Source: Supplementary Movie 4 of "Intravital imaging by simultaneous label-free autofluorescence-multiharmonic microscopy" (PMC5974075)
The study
The authors build a multiphoton microscope that collects four label-free signals at once from a single 1110 nm excitation, and test whether it can follow cells and their surroundings in living, anaesthetised rats with chemically (NMU) induced mammary tumors.

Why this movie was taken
To test long time-lapse imaging of cells outside the vessels. Surgically exposed mammary tissue is filmed at one site 1 mm from a tumor, without any dye or label. Single panel, raw unsmoothed data. Green: second harmonic (collagen fibers). Magenta: third harmonic (optical interfaces; strong in leukocytes and at adipocyte boundaries). Yellow: two-photon autofluorescence (FAD; also seen in red blood cells in vessels). Cyan: three-photon autofluorescence (NADH; also used to follow lipid). Overlapping signals can look white. Recorded for 70 min at one image per 2 s; the file has many repeated frames, so the exact time per distinct frame is uncertain. No clock or scale bar is printed; the typical field for this microscope is 0.4 × 0.4 mm.

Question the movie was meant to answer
How do leukocytes in this tissue behave over about an hour, and do the collagen, fat and vessels around them change?

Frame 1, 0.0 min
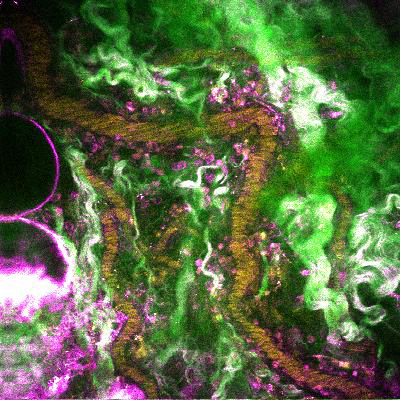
This is living connective tissue of the rat mammary gland, 1 mm from a carcinogen-induced tumor, where vessels, fat, collagen and immune cells share one space. Red blood cells fill a branching set of small vessels and reveal them by their two-photon autofluorescence. The fine cross-striping inside the vessels probably comes from cells moving during the scan, which would mean blood is flowing. Collagen, seen by second harmonic, forms wavy, slack bundles and a denser mat on one side, the crimp expected of fibers not under strong tension. Adipocytes appear as large, dark, smooth lipid-filled spheres outlined by third harmonic at their edges. The lower one borders a saturated patch where several signals overlap, perhaps lipid-rich material or a grazing cut through fat.

Small, rounded, third-harmonic-bright cells, most likely leukocytes, already lie outside the vessels, in the stroma below the horizontal vessel and crowded at its sharp bend. In inflamed tissue, leukocytes exit through small venules and crawl between collagen fibers by reshaping their actin cortex. Tumor signals or the surgical exposure could have recruited these cells; one frame cannot say which, nor whether they are moving. The hour of filming tests that, and whether the surrounding scaffold stays stable.

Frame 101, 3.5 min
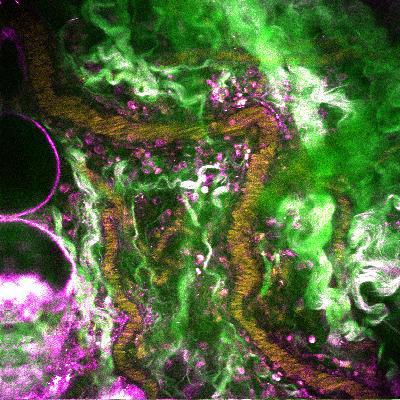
The leukocytes are probably crawling through the stroma while the vessels beside them stay put. Below the horizontal vessel and at its bend, the third-harmonic-bright cells are in a new arrangement after 3.5 min, whereas the vessel course and adipocyte borders are nearly unchanged. Cells also occupy different positions in the gap beside the two adipocytes, and bright round cells now stand out along the lower stretch of the right-hand vessel. Neutrophils in other inflamed tissues crawl at roughly 10 µm/min by actin-driven shape change, fast enough to reshuffle such a group in minutes, but cell type cannot be read here.

Some of the change is a slight shift in focal depth: collagen strands between the vessels appear or drop out, and the lower adipocyte's outline widens a little. Newly visible cells therefore need not be new arrivals, and no leukocyte is clearly caught crossing a vessel wall. Striping persists within the vessels, consistent with continued blood flow.

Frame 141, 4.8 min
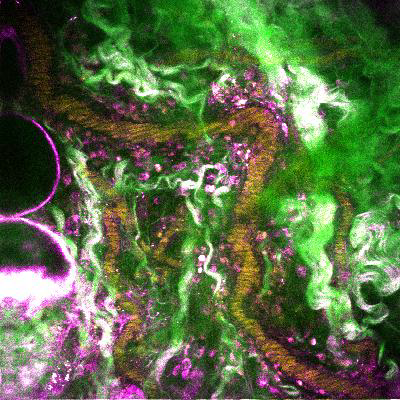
The tissue itself probably changed little in these 80 seconds, because most of the difference comes from a small shift in depth, abrupt near the end. The rounded collagen mass right of the long vessel becomes a wavy strand, the lower adipocyte's rim thickens beside its saturated patch, and a group of third-harmonic-bright cells appears in a dark pocket at the bottom. Fibers and fat do not remodel together this fast. The vessels keep their paths and striping, so their dimmer red-cell autofluorescence does not suggest loss of flow.

The leukocytes are better judged before that jump. In the gap beside the two adipocytes, a third-harmonic-bright structure is irregular and elongated around 4.1–4.4 min, then more compact by 4.8 min, which would fit a cell changing shape as it squeezes past collagen. The richer clusters below the horizontal vessel and at the bend may simply lie in the newly focused plane, so they are not evidence of recruitment. The reshuffling noted at 3.5 min likewise remains only suggestive of crawling.

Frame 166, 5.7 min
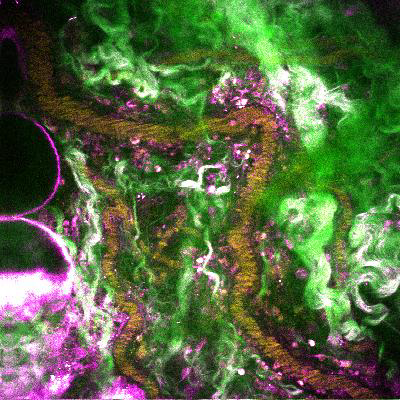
The stroma appears to be moving through the focal plane and partly back, rather than remodeling. The cell-filled pocket at the bottom fades within about 30 s, and the collagen mass right of the long vessel regains some of its rounded upper outline. The saturated lipid-rich patch under the lower adipocyte breaks up and fills in again, too fast and too reversibly for fat to be lost and restored. Breathing or slow settling of the exposed tissue is a likely cause. This supports the earlier depth-shift reading, while vessel paths and striping still fit continued flow.

The leukocytes may differ in how much they move. A bright cell beside the lower part of the long vessel stays almost in place, so it is probably resting or adherent. In the gap beside the adipocytes, the compact third-harmonic signal becomes a narrow, upright one, which could be a cell elongating between adipocyte and collagen or a different slice through a group. The crowd at the bend persists, with no clear vessel exit.

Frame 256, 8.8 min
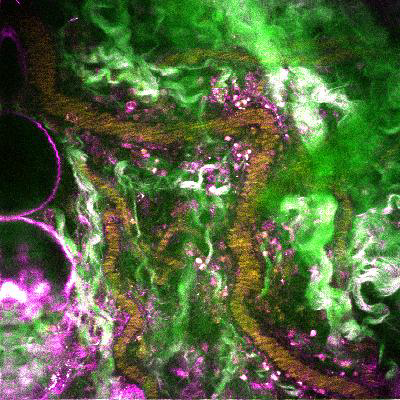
The leukocytes now show two kinds of active movement, one in the stroma and one along a vessel wall. In the stroma, a small third-harmonic-bright cell starts on the upper adipocyte's rim, follows that curved surface downward, and reaches the cleft between the two adipocytes by about 7.3–7.8 min. The fat borders and collagen hardly move meanwhile, so drift cannot explain the path. If the field is 0.4 mm wide, it crawled roughly 30–35 µm at about 15 µm/min, probably with the adipocyte surface as its track.

Along the lower wall of the horizontal vessel, a ring-shaped third-harmonic cell travels away from the bend between 8.3 and 8.8 min, covering about 60 µm at roughly 100 µm/min. That is too fast for crawling and far slower than free blood, whose red-cell pattern changes in every image. It fits a leukocyte rolling on the endothelium, the selectin-dependent step that precedes adhesion and exit in inflamed venules [PMC3603207]. Exit itself is not seen.

Beside the wavy collagen strand, third-harmonic signal lingers after 6.7 min. The saturated lipid-rich patch recedes and the bottom pocket partly returns, so slow depth drift continues.

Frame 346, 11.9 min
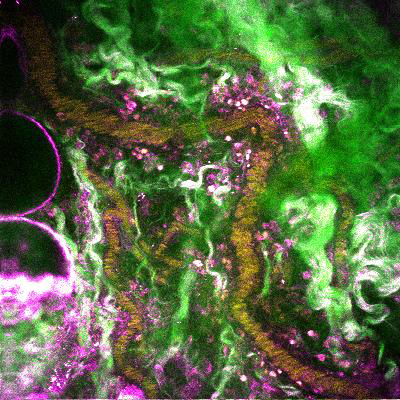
A leukocyte now migrates in a directed way toward the crowd on the outer side of the vessel bend, so movement here is not only local searching. From about 10 min a faint, rounded third-harmonic cell follows the pale collagen toward that crowd, covering roughly 30 µm by 11.9 min, about 15 µm/min if the field is 0.4 mm wide. It passes a compact autofluorescent cell that stays put, and the collagen itself does not shift, so drift cannot explain the path. An attractant from the crowd could guide it, but one cell cannot show that.

Elsewhere the leukocytes mostly hold their territories. The outer crowd stays packed outside the wall, and a bright cell beside the lower long vessel hardly moves, supporting a resting or adherent state. In the gap beside the adipocytes, the elongated third-harmonic signal gives way to several fainter spots, so crawling cells may be exchanging places. The ring-shaped cell on the horizontal vessel's wall slows and fades by about 9.1–9.3 min, as a rolling leukocyte would if it left the plane or the wall.

The saturated patch spreads into a straight-edged band while the adipocyte's rim barely moves, which depth drift and detector overload explain better than lipid entering the cell.

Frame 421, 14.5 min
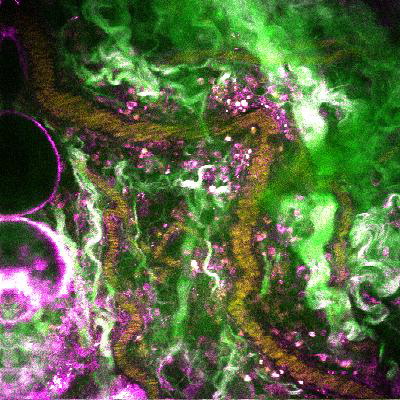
The migrating leukocyte joins the crowd on the outer side of the vessel bend, the first arrival followed from open stroma. It reaches the crowd's edge at about 12.5–13 min and then cannot be told from its neighbours, as expected if it stops or merges there. The autofluorescent cell it passed on the collagen stays in place, so the two differ in motility within the same fibers.

The other leukocytes rearrange locally. The small group above the horizontal vessel is still there, so that earlier gathering was not just a passing focal effect. Beside the adipocytes, the fainter third-harmonic spots along the wavy collagen strand resolve into a few compact ones that change position while the strand holds its course, which fits crawling, though individual paths cannot be followed reliably.

In contrast, one small autofluorescent cell at the inner corner of the bend stays fixed throughout. A circulating cell would be swept away in seconds, so it is probably adherent to the wall or just outside it.

The saturated patch in the lower adipocyte shrinks into rounded blobs and the rim abruptly thickens after 14.1 min, which fits another depth shift, not lipid loss. Vessel striping persists.

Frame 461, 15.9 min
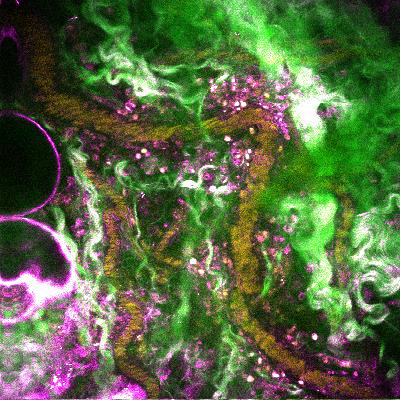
The lower adipocyte is probably unchanged while the focal plane slides through its underside. Over about a minute, the scattered blobs inside it join into a bright, continuous curved border separating its dark lipid interior from a smaller rounded body below, perhaps a second fat cell. The saturated patch therefore looks more like a steep, obliquely cut interface between the two than a lipid deposit, as the first note suggested. The rim's upper side thins and a collagen strand beside the long vessel loses its lower end, which also fits a depth shift.

Between the adipocytes and the wavy collagen strand, a compact third-harmonic group stands out from about 15.2–15.5 min and then stays. Leukocytes may have gathered there, but the strand's own small changes leave focus as an alternative. More cells also show between the long vessel and the collagen mass, with the same ambiguity. The crowd at the bend and the fixed autofluorescent cell persist, so local retention still dominates. Vessel paths and striping are unchanged.

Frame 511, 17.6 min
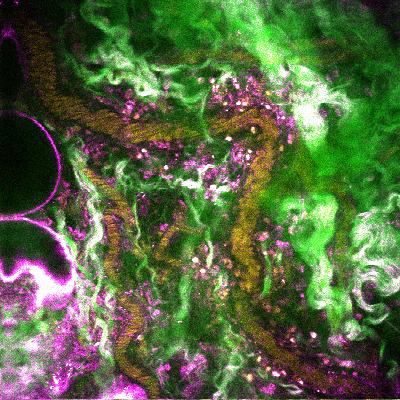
The leukocytes beside the wavy collagen strand are probably still crawling in a loose group rather than settling into a stable cluster. Their third-harmonic signal is compact at about 16.2–16.5 min, then loosens and by 17.6 min lies flatter and closer to the lower adipocyte. The strand's upper part and the neighbouring fat borders hold their courses, which favours cell movement, although paths within the group cannot be followed. This tempers the last note's idea of a gathering that stays.

The crowd at the vessel bend also reshuffles: the row of cells on its outer side becomes patchier, while the autofluorescent cell at the inner corner remains fixed, consistent with adhesion.

The rounded body under the lower adipocyte loses its lower outline, mostly after 17.0 min, making a second fat cell less certain. Cells reappear in the bottom pocket as the lower long vessel dims, so depth drift probably contributes. Striping still fits flow.

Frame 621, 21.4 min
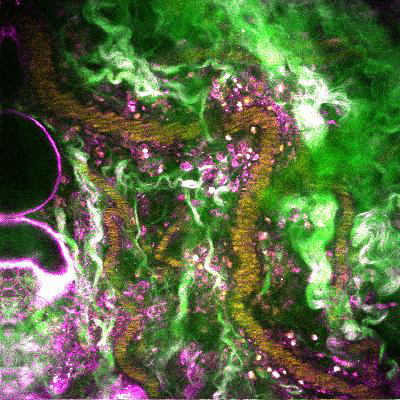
Leukocytes are probably being recruited to the crowd on the outer side of the vessel bend, because a second cell completes the route the first one took and a third has set out. The second crawls along the pale collagen and enters the crowd's edge by about 20 min at roughly 12 µm/min; the third starts along the same fibers at about 18 min and is approaching at 21.4 min. The collagen keeps its course, so depth drift does not explain these paths. Repeated use of one route suggests shared guidance, by fibers, by an attractant, or by both.

Below the horizontal vessel, on the inner side of the bend, leukocytes resolve as separate round cells and slowly fill more of the space; arrivals and a focal shift could both contribute. The autofluorescent cell at the bend's inner corner remains fixed. Along the wavy strand beside the adipocytes, third-harmonic signal becomes upright by 19.5 min, then a speckled band, as expected of cells crawling along the fiber.

The long vessel's lower stretch, dim at 17.6 min, becomes bright and continuous from about 20.2 min with its striping intact, so it came back into focus rather than refilling. The lower adipocyte's inner border smooths into an arch over a textured body, probably an oblique cut or a second cell.

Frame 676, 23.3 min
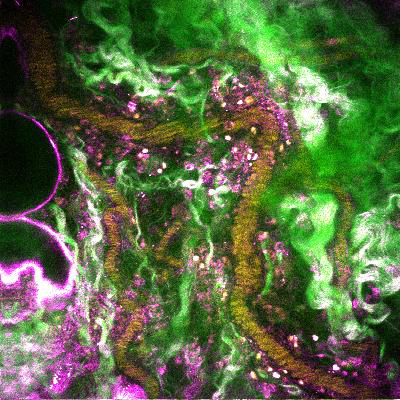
The leukocytes still shift locally while the vessels and fat hold their places. The speckled third-harmonic band along the wavy collagen strand thins, leaving by 23.3 min a more compact spot between strand and adipocyte, again as expected of cells moving along the fiber or out of this plane. A rounded, third-harmonic-bright cell becomes distinct on a thin collagen fiber between the small vessels from about 22.4 min and lies slightly lower by the end. It is probably a leukocyte using the fiber as a guide, though its earlier path is unclear.

At the vessel bend, cells on the outer side form a clearer row along the wall, and the autofluorescent cell at the inner corner stays fixed, consistent with retention. No wall crossing is visible.

The lower adipocyte's smooth arch becomes scalloped again while its outer rim barely moves, and a collagen coil beyond the long vessel opens around a dark center. This reversal favors depth drift over remodeling, so the arch alone cannot establish a second fat cell. Vessel striping still fits flow.

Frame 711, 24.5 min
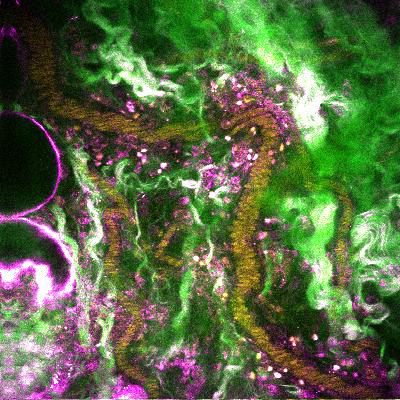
Several leukocytes are holding position while the tissue around them drifts in depth. Below the horizontal vessel, the brightest compact cells stay almost in place for these 70 seconds, as does the autofluorescent cell at the inner corner of the bend. At the crawling speeds suggested earlier they would have moved a body length or more, so they are probably adherent or paused. Around them, the third-harmonic crowd changes texture: it becomes denser beside the branching collagen strand, and the clear row outside the bend turns patchier. Some cells may be crawling there, but focus also contributes.

The lower adipocyte's rim thickens and its bright inner border climbs, mostly after 23.9 min, as the faint vessel above the bend fades. Together these fit a changing optical slice, not shrinking fat or lost perfusion. The rounded cell on the thin collagen fiber also fades, so its fiber-guided movement remains unproven. Vessel striping still fits flow, and no wall crossing is visible.

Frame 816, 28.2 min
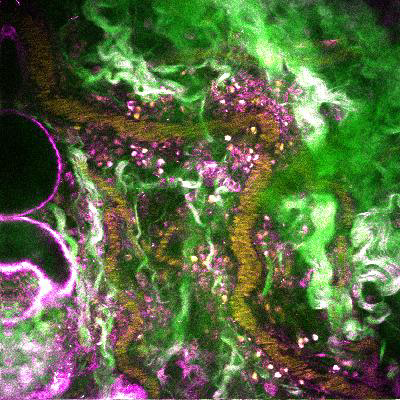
The leukocytes are thickening on the inner side of the vessel bend while many bright cells there hold position. Their third-harmonic signal packs more closely around the branching collagen strand, while the brightest cells below the horizontal vessel and the autofluorescent cell at the bend's inner corner barely move, extending the evidence for adhesion or pausing. Above the horizontal vessel, the small group gains several autofluorescent members, though a new depth would look alike. Between the lower adipocyte and the wavy collagen strand, a compact third-harmonic signal becomes prominent by 25.8–26.3 min, shifts downward along the strand, then weakens. The strand hardly moves, so this is probably a leukocyte crawling through the gap.

The red-cell autofluorescence at the elbow of the bend falls to about half its starting strength by 28 min, while the pattern in the long vessel still changes in every image. Flow therefore continues, and the elbow is probably becoming covered or leaving focus. In the faint vessel beyond the outer crowd, a stationary streak of third harmonic and autofluorescence brightens and gains a second piece, possibly cells lodged there.

The lower adipocyte's border gradually closes around a rounded body with a speckled interior unlike the dark lipid of its neighbours. No wall crossing is visible.

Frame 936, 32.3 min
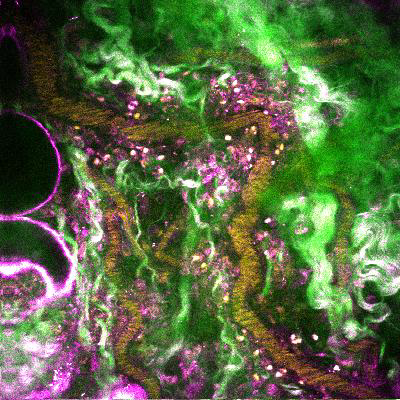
Leukocytes keep arriving at the outer side of the vessel bend and are also filling the corridor between the adipocytes and the wavy collagen strand. Another cell crawls the now familiar collagen route and enters the outer crowd between about 28.3 and 30.6 min at up to 20 µm/min, and a further one sets out by about 31 min. Successive cells taking one path in the same direction resemble the chains of chemotactic cells that feed neutrophil swarms elsewhere [PMC9038224], although no attractant is reported here and cell type is not marked.

In the corridor, a third-harmonic-bright spot beside the upper adipocyte is lost after 28.9 min while signal builds farther down the strand's inner side. By 32.3 min the cells cover about a third of this space, up from less than a quarter at 28.2 min. The fat borders and strand hold their courses, which favours crawling, though the lost cell cannot be matched to one lower down.

Beside the long vessel, third-harmonic-bright cells become more prominent from about 30.9 min; these could be local gatherings or cells entering the plane. In contrast, the autofluorescent cell at the bend's inner corner and several bright cells below the horizontal vessel stay put. The rounded body under the lower adipocyte loses its lower border again, which fits depth drift. Vessel striping persists.

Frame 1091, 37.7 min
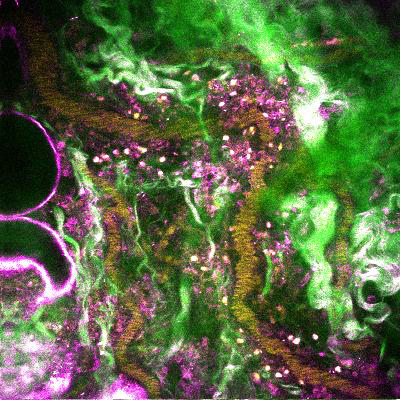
Leukocytes are gathering at the bend and in the corridor by the adipocytes at the same time. At the outer side of the bend, about three more cells come in along the same collagen route between 32 and 37.7 min, at roughly 10–16 µm/min, and none is seen leaving by it. In the corridor, scattered third-harmonic-bright cells become a crowd that presses against the wavy strand around 35 min and still fills more of the space at 37.7 min than at 32.3 min. The strand and adipocyte borders barely move, which favours crawling, though a short collagen fiber beside the cleft sharpens, so focus may reveal some cells.

The red-cell autofluorescence at the elbow of the bend weakens further as cells come to overlie it, to about a third of its starting level. Striping continues on both sides, so a crowd over the vessel or a tilted slice explains this more simply than a blockage.

Within the collagen mass beyond the long vessel, a rounded cell becomes bright and elongated at 33–35 min and then fades, as expected of a crawling cell leaving the plane. From about 34.6 min another small cell begins to move through the tissue between that mass and the long vessel. The fixed cell at the bend's inner corner and several bright cells below the horizontal vessel stay put.

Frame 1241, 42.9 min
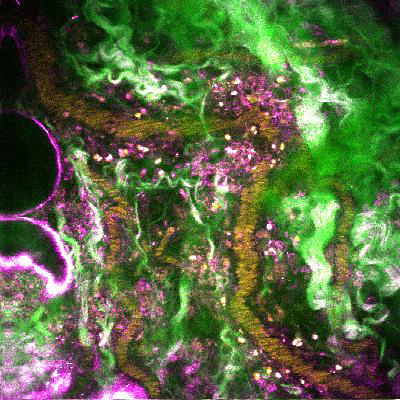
Leukocytes are probably rolling along the wall of the horizontal vessel while the crowds outside it persist. A ring-shaped third-harmonic cell appears on the vessel's lower margin at 39.3 min and can be followed for just over a minute as it stretches and moves away from the bend, about 25 µm at roughly 20–25 µm/min. A second ring stays on the wall farther along from 39.8 to 41.1 min, shifting only slightly. As it is lost, a similar ring appears about 50 µm away in the same direction, which could be the same cell released or another one. The first cell's pace and position fit slow rolling or fast crawling on the endothelium, the steps before exit in inflamed venules [PMC3603207], although no crossing is seen. Rolling would also mean that this vessel carries flow.

The corridor beside the adipocytes stays about as full as at 37.7 min, but its third-harmonic clumps break into finer, more scattered signal. The short collagen fiber beside the cleft fades meanwhile, so drift and crawling both contribute. Another cell completes the collagen route into the outer crowd by about 39.5 min.

Red-cell autofluorescence at the bend's elbow recovers only slightly at 39–41 min, then weakens again. Most of the bright row below the horizontal vessel stays nearly fixed, which fits paused or adherent cells.

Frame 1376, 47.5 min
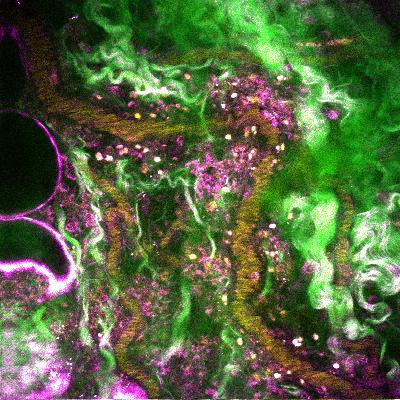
Leukocytes pack together on the inner side of the vessel bend, the largest jump in crowding there so far. From about 44–45 min their third-harmonic signal becomes denser and spreads down over the branching collagen strand, covering about a quarter of that area at 47.5 min, up from about a sixth at 42.9 min, and forming one continuous patch. The strand's second harmonic weakens as the cells cover it. Crawling toward a common attractant would bring cells together this way. However, the lower adipocyte's border smooths into an arch by 45.2 min and the collagen mass beyond the long vessel fills in, so some cells may have entered the focal plane.

On the outer side, one more cell follows the collagen route into the crowd at about 42–46 min, near 8 µm/min. Such arrivals cannot be explained by depth drift. The small cell that left the tissue beside the collagen mass has moved up along the outer side of the long vessel toward the bend.

A round third-harmonic-bright cell appears late in a dark pocket of the dense collagen outside the bend. Most of the bright row below the horizontal vessel stays put, so paused and mobile cells coexist. Red-cell autofluorescence at the elbow stays below a quarter of its starting level, while striping on both sides is consistent with flow. No wall crossing is visible.

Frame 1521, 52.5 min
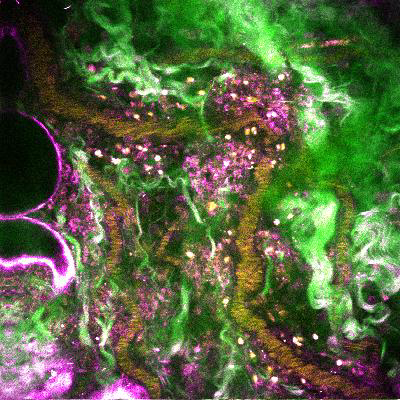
Leukocytes on the inner side of the vessel bend stay packed for the full five minutes, which strengthens the idea of a lasting gathering, while the outer crowd keeps receiving cells. Two cells cross the collagen into the outer crowd between about 50 and 53 min at roughly 8–11 µm/min, and another starts as the interval ends. A small autofluorescent cell also advances along the outer side of the long vessel toward the bend, visible through the collagen as a compact moving point. The crowd therefore draws cells from at least two directions.

In the corridor beside the wavy strand, cells clump near the fat-cell cleft at 48.4 min, spread by 50.1 min, and by 52.5 min fill more of the space than at 47.5 min, some lined along the upper adipocyte's rim. That rim barely moves, so crawling along the fat surface is probable.

The bright row below the horizontal vessel is mostly static, but two neighbours appear to separate between 49 and 51 min; one holds its place while the other shifts roughly 7–9 µm toward collagen, if it is the same cell. That would suit slow crawling or detachment.

The round cell in the outer collagen pocket moves a little toward the dense fibers and is lost, by crawling or drift. Red-cell autofluorescence at the bend's elbow stays weak, but striping in the long vessel still fits flow.

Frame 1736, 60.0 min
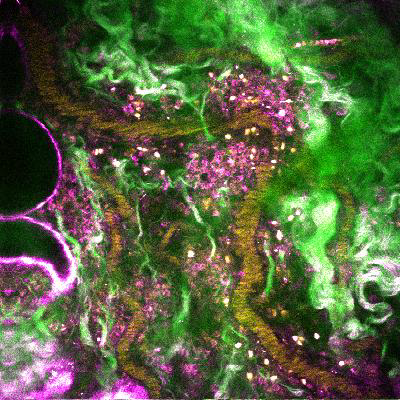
Leukocyte gathering is near its fullest extent on both sides of the vessel bend and in the corridor by the adipocytes. In the corridor, third-harmonic signal builds near the fat-cell cleft by 55 min, reaches the strand by about 56 min, and then covers nearly half the space, about two and a half times the opening level. The upper adipocyte's rim and the strand hold their courses, so crawling likely contributes. The corridor has therefore filled over the hour, not merely gathered and emptied.

The inner crowd surrounds a small dark spot from about 57.5 min. Neutrophils in other tissues swarm around damaged cells [PMC9038224], but a gap between cells would look the same. Another leukocyte enters the outer crowd along its usual collagen route by about 56 min, and the autofluorescent cell climbing beside the long vessel reaches the bend's outer margin.

Red-cell autofluorescence at the elbow fades almost completely by 60 min, leaving a dark gap between the horizontal and long vessels. The pattern in the long vessel still changes in every image, so flow continues there. The elbow has probably been covered or pushed out of the plane, although narrowing cannot be excluded.

Above the horizontal vessel a few cells form a tighter clump by 58.7 min, while most of the bright row below it stays fixed. No wall crossing is visible.

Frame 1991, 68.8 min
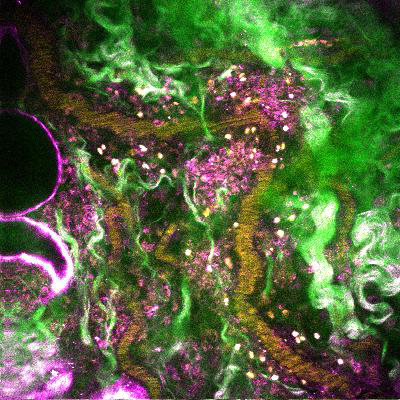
The crowds at the vessel bend persist and still take in cells, while the corridor beside the adipocytes loosens only slightly. The autofluorescent cell that climbed beside the long vessel merges into the margin of the outer crowd by about 64–65 min, after covering more than 150 µm in a straight line in half an hour, roughly 5–6 µm/min net. That is long-distance, directed migration, slower than the cells arriving along the collagen from the other side. A further cell starts along that collagen route at about 67 min.

The inner crowd stays packed and its dark spot fills in, which makes a transient gap likelier than a swarm around a damaged cell. In the corridor, the dense third-harmonic signal resolves from about 62.9 min into separate, often ring-shaped cells, but these still cover about twice the area seen at the start. The clump above the horizontal vessel gives way to scattered cells, while most of the bright row below it and the fixed cells at the bend remain in place.

The elbow of the bend stays without clear red-cell autofluorescence although the long vessel keeps its changing striping, so perfusion continues there. A small capillary-like loop sharpens and collagen beyond the long vessel changes outline, as expected from depth drift. No wall crossing was caught.

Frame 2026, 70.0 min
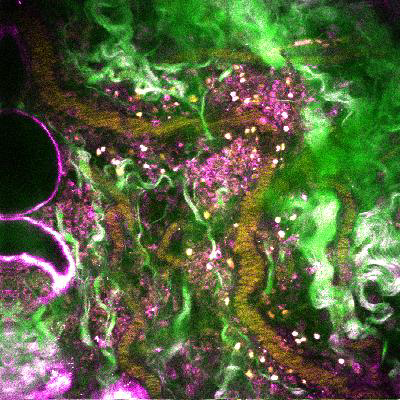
The leukocytes finish the hour far more clustered than they began, in two dense crowds on opposite sides of the vessel bend and a filled corridor beside the adipocytes. These did not visibly change in the last 70 seconds, so the gatherings are lasting rather than passing. One more cell, moving along the pale collagen since about 67 min, reaches the outer crowd's edge as the recording ends, so recruitment has not clearly stopped.

In the corridor the third-harmonic signal remains a dense patch between the fat-cell cleft and the wavy collagen strand, though ring-shaped cells become harder to separate. The bright row beneath the horizontal vessel hardly moves, consistent with retention.

The collagen mass beyond the long vessel develops a darker center as the capillary-like loop dims and a vessel above the bend grows clearer, which fits depth drift better than remodeling in 70 seconds. The elbow still lacks clear red-cell signal, but striping in the long vessel fits flow.

The hour thus supports directed crawling, arrest and net gathering of leukocytes, a pattern like neutrophil swarming, within vessels and fat that largely keep their layout. Whether the tumor, the surgery or the imaging itself set it off remains open, and no wall crossing was caught.

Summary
Leukocytes in this tumor-adjacent mammary stroma gather into lasting clusters over the hour. At 0 min, scattered third-harmonic-bright cells already lie outside the vessels. By the end there are two dense crowds on opposite sides of the vessel bend and a filled corridor beside the adipocytes. On the inner side of the bend, the area occupied by cells rises about fivefold, gradually to about 32 min and then in a jump at 44–47 min. In the corridor it roughly doubles, with swings.

Directed migration feeds the outer crowd. From about 10 min to the end, roughly a dozen cells crawl one after another along the same collagen into it, at about 8–20 µm/min if the field is 0.4 mm, with no comparable traffic outward. Another climbs more than 150 µm beside the long vessel between 35 and 65 min and joins it. Ring-shaped cells move along the horizontal vessel's wall at 8.3–9.1 and 39.3–41 min, probably rolling leukocytes. Other bright cells stay in place for tens of minutes.

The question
The movie answers the first part well: leukocytes crawl, arrest and accumulate, a pattern like neutrophil swarming, in which early arrivals release attractants such as leukotriene B4 that recruit more cells [PMC9038224]. Tracked arrivals show that the growth is not only a focal effect, although slow depth drift contributes. The trigger is unresolved: tumor, surgery, anaesthetised exposure and imaging light cannot be separated, and no vessel exit was caught. Cell type is not marked.

Vessel courses persist, and red-cell patterns in the long vessel keep changing, so flow continues there. At the bend's elbow, however, red-cell signal falls from about 21 min and is lost by 60 min, probably because cells cover the vessel or push it out of the plane. The adipocyte rims hold, but the lower adipocyte's inner border changes lastingly after about 15 min, most likely as the tissue settles in depth. Collagen keeps its main layout while its signal near the bend weakens. Time is known to within about 5%, so the assumed field size is the main limit on speeds.

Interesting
One collagen route repeatedly delivers cells to one crowd. Fibers, an attractant gradient or both could guide them; I am confident of the directed traffic, not of the cause. Labelled neutrophils, leukotriene B4 receptor blockade, no-tumor surgical controls and a site illuminated only at the end would separate the possibilities.

Compact, bright, stationary cells become more common, from about 35 to about 60 by 33 min in one count and then level; a looser count rises only by a fifth. They could be arrested, activated or dying granulocytes, or cells altered by light. A stationary streak of third harmonic and autofluorescence also grows in a faint vessel beyond the outer crowd from about 16 min, perhaps cells lodged there. Viability and vessel-wall markers would test both; confidence in identity is low.

Collagen second harmonic drops where cells fill the inner side of the bend, and most steeply as they do. Cells could push fibers aside or degrade them, but similar dimming in stroma without a dense crowd makes drift an equal candidate. Registered depth stacks with protease inhibition would help.

